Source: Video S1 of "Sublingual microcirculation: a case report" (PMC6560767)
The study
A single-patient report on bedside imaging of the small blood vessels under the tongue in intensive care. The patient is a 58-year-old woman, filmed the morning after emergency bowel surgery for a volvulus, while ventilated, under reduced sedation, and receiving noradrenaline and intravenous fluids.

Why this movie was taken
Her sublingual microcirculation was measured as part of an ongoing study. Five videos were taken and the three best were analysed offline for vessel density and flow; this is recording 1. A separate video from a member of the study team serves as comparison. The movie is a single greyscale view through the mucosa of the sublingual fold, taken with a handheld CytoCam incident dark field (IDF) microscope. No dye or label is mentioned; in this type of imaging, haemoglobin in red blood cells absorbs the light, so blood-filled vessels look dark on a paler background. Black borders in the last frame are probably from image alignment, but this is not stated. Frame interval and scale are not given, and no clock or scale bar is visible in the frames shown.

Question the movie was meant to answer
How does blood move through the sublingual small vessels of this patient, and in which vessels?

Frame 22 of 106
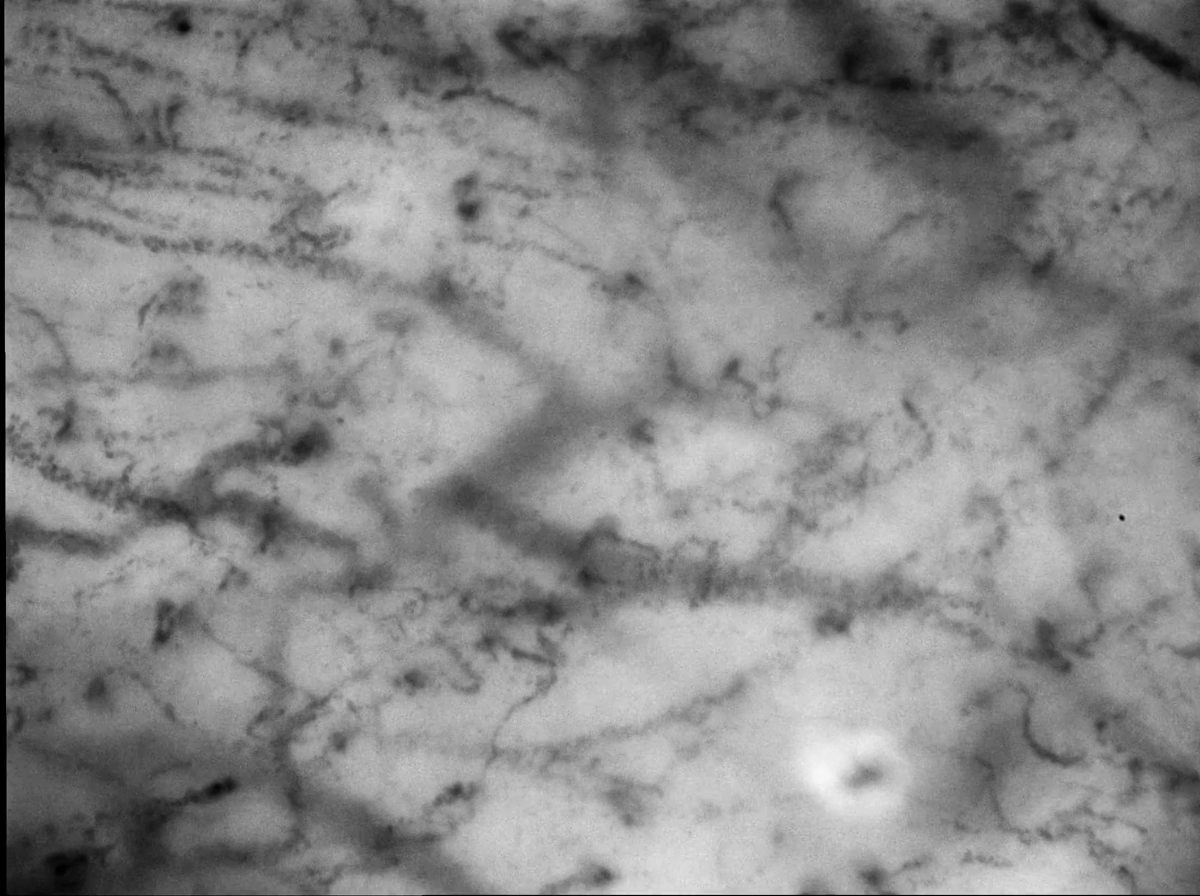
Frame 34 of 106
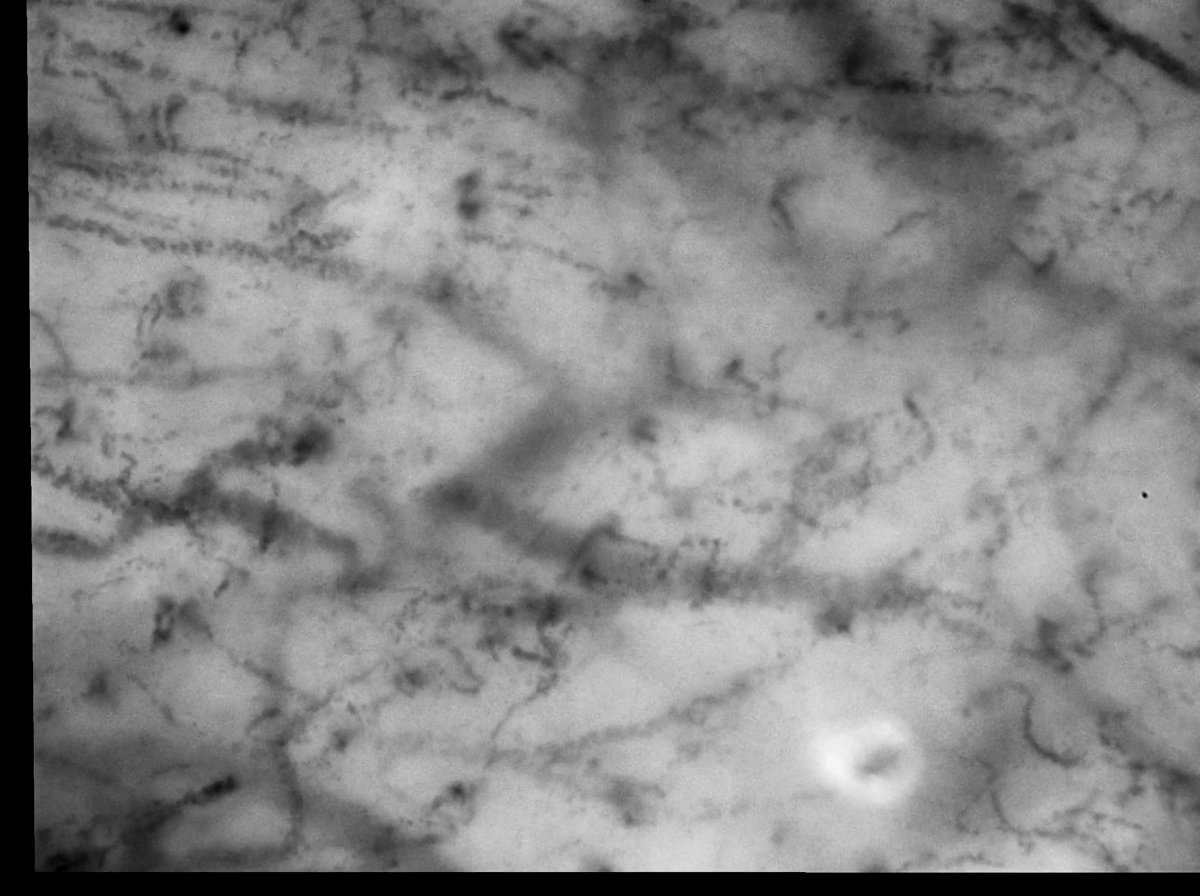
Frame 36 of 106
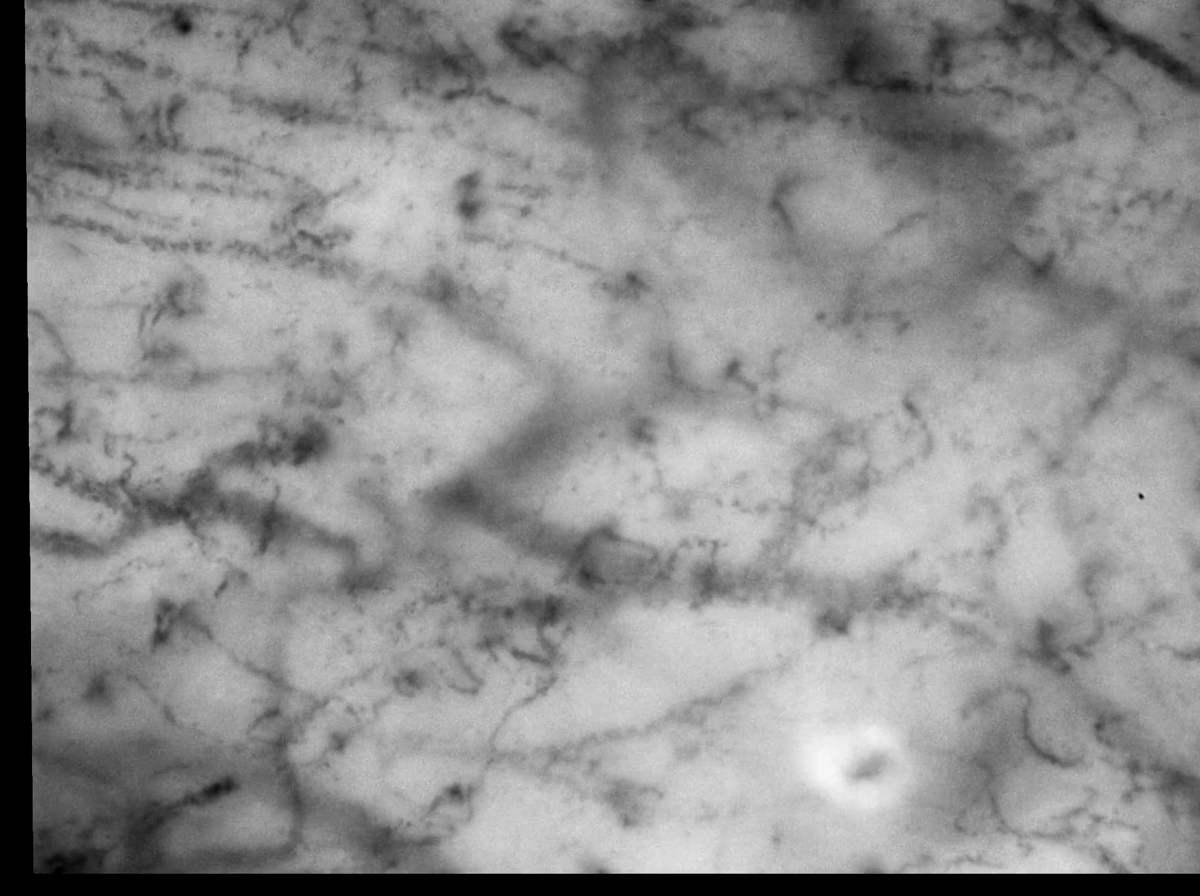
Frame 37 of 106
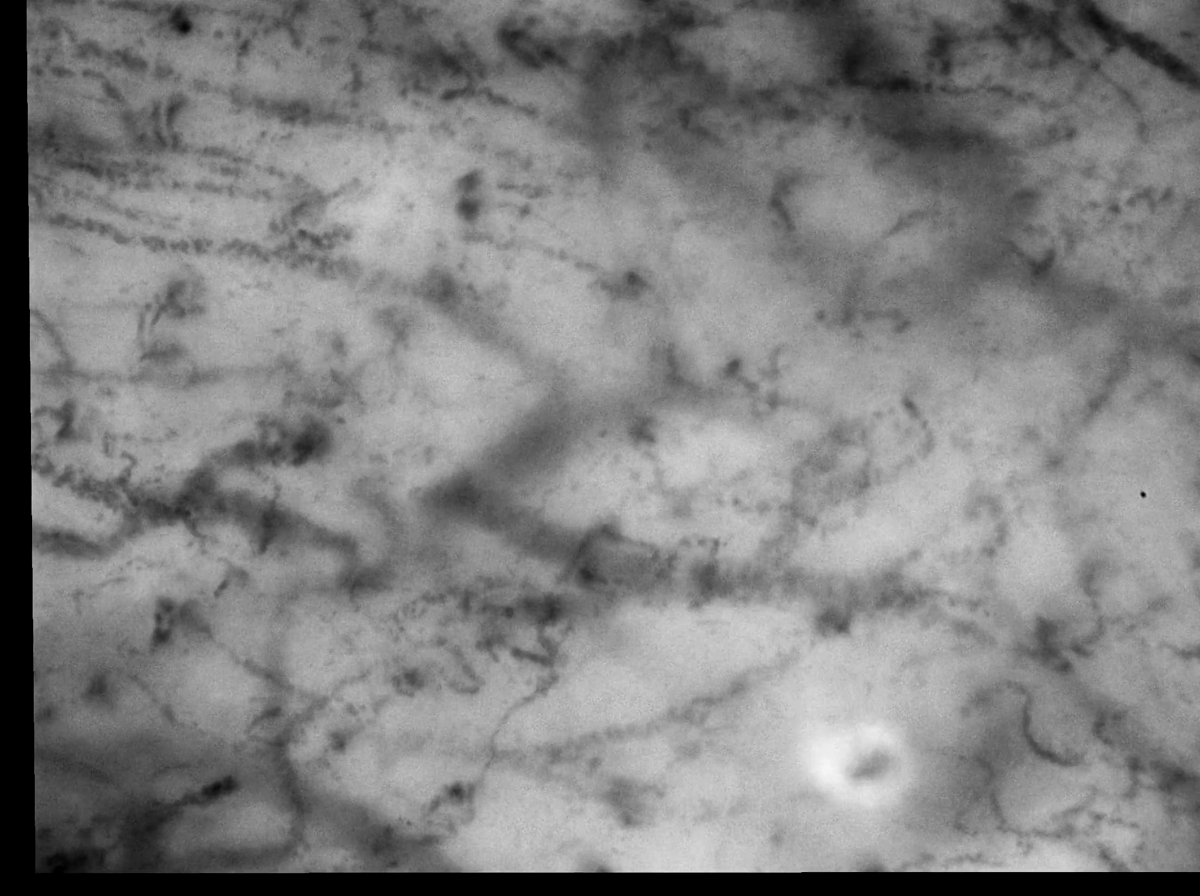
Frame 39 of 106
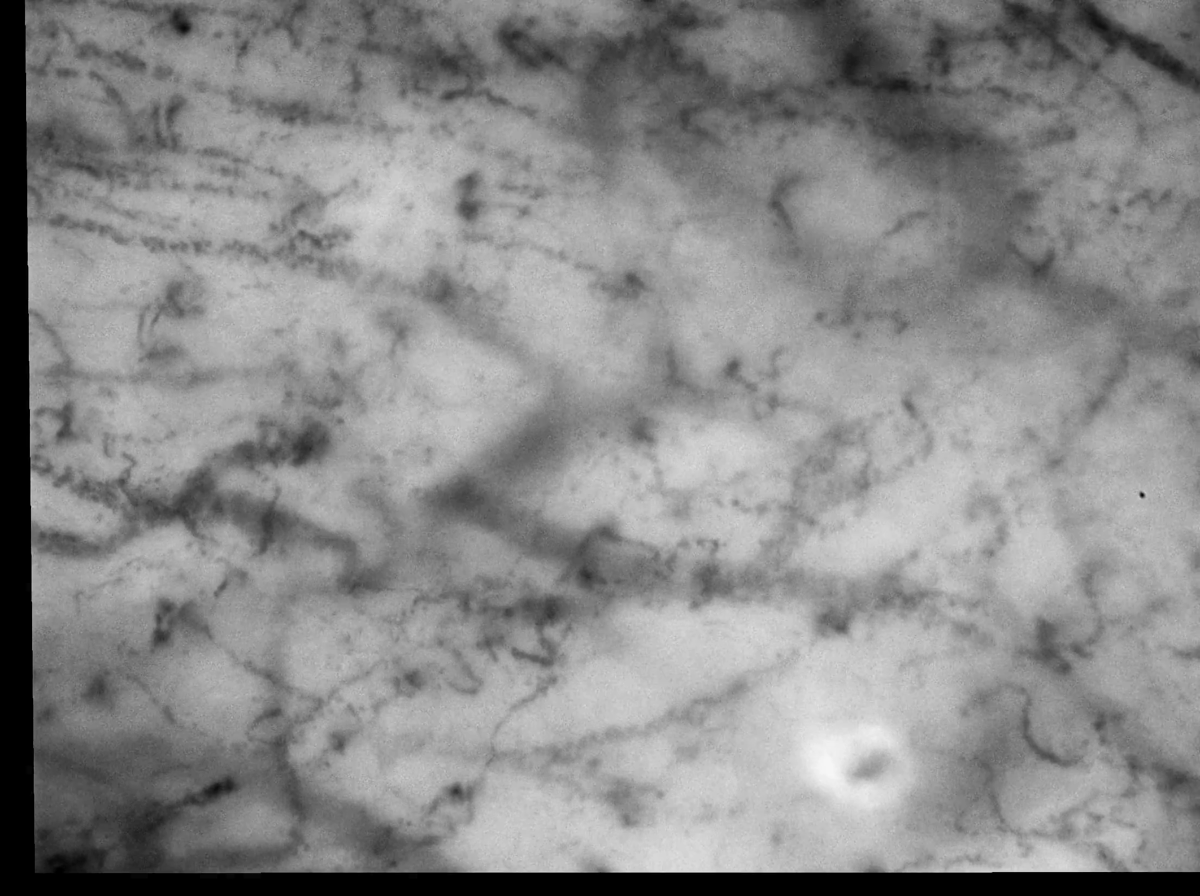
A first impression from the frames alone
One outlet of the fork halts abruptly while its sister outlet keeps flowing. Seen: clumps in the coarse-grained branch slide about three cell widths and almost stop near 33-34. Cells in the short vessel leaving the same fork continue, and a first paler stretch enters that vessel at about the same time. Known: in branching networks, flow and red-cell distribution affect each other because local haematocrit sets viscosity. Inference: a jam of aggregates or locally raised resistance in one outlet could redirect flow and plasma into the other. The mucosa shifts under the probe at about the same time, so local compression is a rival cause. The two outlets share an inlet, so a fall in supply alone does not explain the halt.

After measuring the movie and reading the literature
One branch stalls while the whole fork slows
In this sublingual video, clumped blood in one branch of a small venous fork nearly stops at frames 33-36, but the inflow and the sister branch lose about half or more of their speed at the same time, as the tissue stops sliding under the probe, so the sister received no extra flow.

The cause of this event cannot be tested here: probe force was not recorded, there is no clock, and it happened once, at one fork.

The fork lies at the left edge of the field. Blood arrives through its lower right limb and leaves by the coarse-grained branch and the short, broad vessel. The upper right limb carries blood slowly away and is a third outlet.

The halt is real. Clumps in the branch slid about 14 px between frames 22 and 33, then only 2-3 px over frames 36-47 and none leftward over 47-58, whether or not the tissue was locally registered. Stalled veins read zero by the same measure, and imposed speeds were recovered in 15 of 15 tests. Cells in the sister vessel do keep moving.

The proposed switch fails its own test. From frames 30-34 to 34-37 the branch fell from 1.4 to 0.1 px per frame, but the sister also fell, from 3.2 to 1.5, and the inlet from 3.7 to 1.6. All five tracked segments were slower afterwards. The sister therefore gained no speed. Nor was the pale stretch a first: pale streaks entered earlier, and the vessel's entry darkened after the halt.

The whole fork thus lost drive. Flow had surged while the mucosa slid under the probe, and fell as the slide ended and the image jumped sideways. Probe pressure or traction is the leading cause by inference: guidance lists sluggish, absent, alternating or reversed venular flow as its signs (PMC2556744). Against it, the link between slide and flow is weak for inlet and sister outside frames 23-48 (-0.36 and -0.22), and a later sideways move did not restore flow. A dip in supply, in a patient with a mean pressure of 61 mmHg, remains open.

A residue is possible. The branch fell furthest, and the sister's share of inlet speed may have risen a little (0.9-1.1 before, 0.9-1.6 after). Clumped blood stalling at low drive could do this, as aggregation hinders venular flow more at low pressure in rats (PMC4605724). But the branch share depends on the window, 0.06 to 0.50 after the halt against 0.38 to 0.59 before, so this is only a lead.

The paper's Fig. 3A colours the branch as no flow and the sister as intermittent, without the timed halt. The healthy movie showed no such halt in six sampled vessels, a weak negative because flow there is fast.

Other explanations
1) A jam in the branch redirects flow to the sister (first reader). For: the branch falls most (1.4 -> 0.1), and sister/inlet is somewhat higher after the halt in a check (0.86-1.14 before; 0.94, 1.36, 1.62 after), so a small shift of SHARE to the sister is possible. Against: absolute sister speed halves (3.2 -> 1.5) and the inlet falls as much. As the main cause 0.06. Note that a lower inlet speed alone was the first reader's alternative sign of a switch; it is met, but the sister's simultaneous fall meets the stated refutation.
2) Clumped blood stalls preferentially when drive falls (secondary effect). For: branch/inlet 0.06-0.26 in most later windows. Against: 0.50 at 36-44 in the resampled estimate, about the value before; no width, haematocrit or aggregation data. 0.25 as contributor.
3) Cardiac, respiratory or arterial dip in supply. For: slows all vessels of the fork; heart rate 117-118, MAP 61 near the recording. Against: one large non-recurrent drop coinciding with the slide. No clock, so untestable. TLvein1 elsewhere also drops (0.98 -> 0.33) but steps at frame 32 and correlates only 0.21 with the inlet; most other veins are already stalled. 0.3.
4) Registration artefact. Against: unchanged with none or three references; controls read zero. <0.03.

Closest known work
Nearest: PMC2556744 (passages read), consensus that probe pressure, even focal, gives sluggish, absent, alternating or backward venular flow. Same: that behaviour. Left as new: only the frame-by-frame description of one fork.
PMC2915944 (passages read): defines pressure artefact as stopped or slowed venular flow and measures drift. Differs: does not relate drift to flow frame by frame.
PMC4605724 (first 12,000 characters read): aggregation in rat venules reduces flow more at low arterial pressure. Differs: steady states.
PMC5355999, PMC9270315: abstract openings only, on aggregate partitioning at a T-bifurcation and on model oscillations. Leads, not tests.

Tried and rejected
A lower-left capillary fork was considered first and dropped. Lag-correlation velocities aliased in fast segments and were replaced. Cardiac periodicity not assigned: no frame interval. Capillary and top-right vein tracks gave unstable speeds and were not used. My first wording, that the sister slowed strictly in proportion to the inlet, was withdrawn after a check.

